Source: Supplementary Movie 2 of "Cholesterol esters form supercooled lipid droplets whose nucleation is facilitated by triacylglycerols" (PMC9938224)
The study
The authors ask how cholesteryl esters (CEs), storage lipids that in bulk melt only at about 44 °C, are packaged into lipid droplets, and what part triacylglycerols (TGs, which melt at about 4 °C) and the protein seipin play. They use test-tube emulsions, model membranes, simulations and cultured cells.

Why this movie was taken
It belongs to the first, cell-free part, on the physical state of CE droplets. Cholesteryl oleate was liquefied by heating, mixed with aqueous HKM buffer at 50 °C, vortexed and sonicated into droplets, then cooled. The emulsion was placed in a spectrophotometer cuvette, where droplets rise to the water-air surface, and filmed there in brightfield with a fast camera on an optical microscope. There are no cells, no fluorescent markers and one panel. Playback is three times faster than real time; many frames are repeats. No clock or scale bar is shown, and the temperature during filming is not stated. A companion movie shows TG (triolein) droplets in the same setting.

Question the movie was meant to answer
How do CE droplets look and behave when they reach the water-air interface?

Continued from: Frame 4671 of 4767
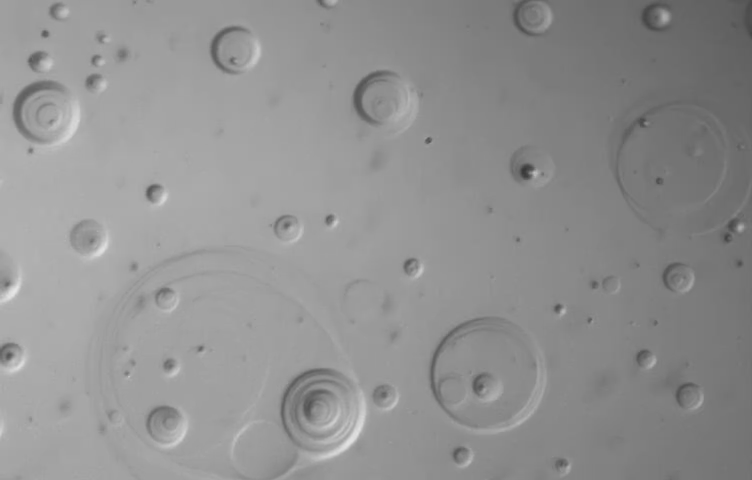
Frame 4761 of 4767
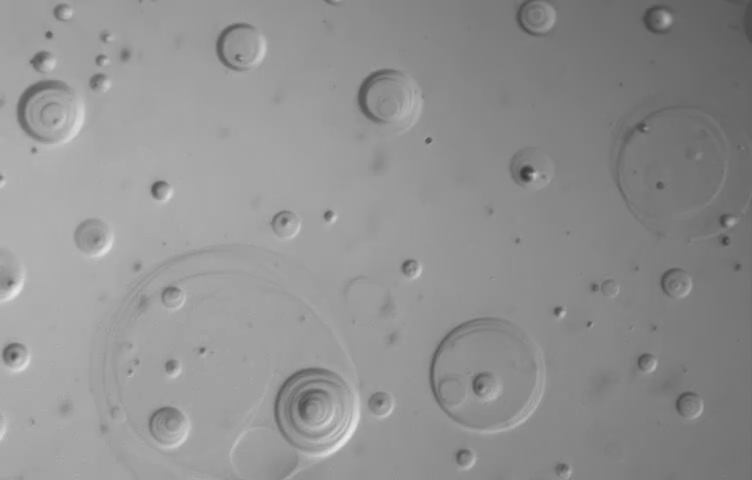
The newly fused cholesteryl oleate body keeps contracting, but far more slowly than when its film broke. Interfacial tension probably drives this against viscous drag or resistance from the terraces: the terraced part moves inward by only about a tenth of its width relative to the lens's other contents, and the shared outline still bulges around it. Droplets on both sides continue inward while those above move slightly upward, matching the flow seen after fusion.

The terraces remain intact, as do the clear lens's dome and faint circle. The recently merged ringed lens also keeps its pale crescent, though slightly altered lines there may hint at slow levelling. A small droplet at the broad, faint lens's far rim shifts inward and parts from its dark companion; it may be entering the lens, but uptake is unconfirmed.

The ester therefore behaves as a mobile material with persistent internal relief. This fits smectic-like order, as known for cholesteryl esters, but brightfield cannot exclude an ordinary viscous liquid.

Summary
Cholesteryl oleate, the storage ester studied here as a protein-free lipid-droplet core, rises by buoyancy to the water-air surface. There, interfacial tension rounds it while internal structure persists. No clock is shown, so times are frame numbers. At frame 1, ringed, clear and flattened droplets coexist. From the interval ending at frame 691, compact particles abruptly become wider lenses, probably as they break through to the air; this recurs in most intervals through frame 4671. Shear turns and displaces droplets around frame 1291.

Fusion is intermittent. A second clear lens takes up a droplet by 1821, leaving a dome, then absorbs its touching neighbour by 2841, leaving a faint circle. Near 3060, a breakthrough, the fusion of two ringed lenses and a rearrangement of the largest compound lens follow one another closely. A ringed lens absorbs its attached partner gradually by 4331. By 4671 the terraced droplet joins the largest lens, and its rings remain at 4761. Contact or near-contact can therefore last long before fusion, probably limited by water-film failure. Outlines then usually round faster than relief levels, although the gradual fusion shows that rounding can also be slow.

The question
The movie answers the question partly. CE droplets at the interface break through, spread into mostly smooth-rimmed round lenses, and many carry concentric rings or enclosed bodies (frames 1, 1291, 3151). They drift, deform and fuse, so at least some ester is mobile, and none looks faceted. Yet terraces persist from 1291 to 4761, even through fusion (4671), and the clear lens's dome and circle persist through 3151, 4381 and 4761. In the companion TG movie, droplets also break through and fuse but stay smooth, without rings, so the rings belong to CE under these conditions. In the study's third movie, a CE lens stays clear until it touches a seed and then turns into a dark, branched crystal, so clear CE lenses of this kind can be uncrystallised and metastable. The rings could be steps held by smectic-like order or instabilities of spreading liquid ester. Cholesteryl oleate is known to become smectic near body temperature [PMC9607156], but brightfield without polarisers or a stated temperature cannot identify the phase or exclude a very viscous liquid or trapped water.

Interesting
First, terraces survive fusion (4671–4761). Ester may flow sideways while thickness steps heal slowly, which could slow core mixing in CE-rich droplets. Confidence is high for persistence and low to moderate for layering. Polarised microscopy, X-ray scattering and interferometry during a temperature ramp, with added TG, would test this.

Second, fusion follows very unequal waits: the thick-rimmed neighbour lay against the clear lens from about 1730 until about 2690, while other pairs merged sooner. Its approach began just after the lens took up a droplet, as neighbours converged, so one uptake may set up another contact. Water-film drainage may set the delay, although surface order could too. Confidence is moderate. High-speed interferometry of paired droplets could measure film thickness, with phospholipid, TG or temperature varied.

Third, some particles become crinkled or mottled patches before smoothing into spotted lenses (before 691, 2841 and 4331). Breakthrough may disrupt ordered ester, or spreading liquid may be briefly unstable, and the spot may be an unspread core. Confidence is moderate for the sequence and low for the cause. Faster polarised imaging, with a water-soluble dye to reveal trapped buffer, could separate these explanations.

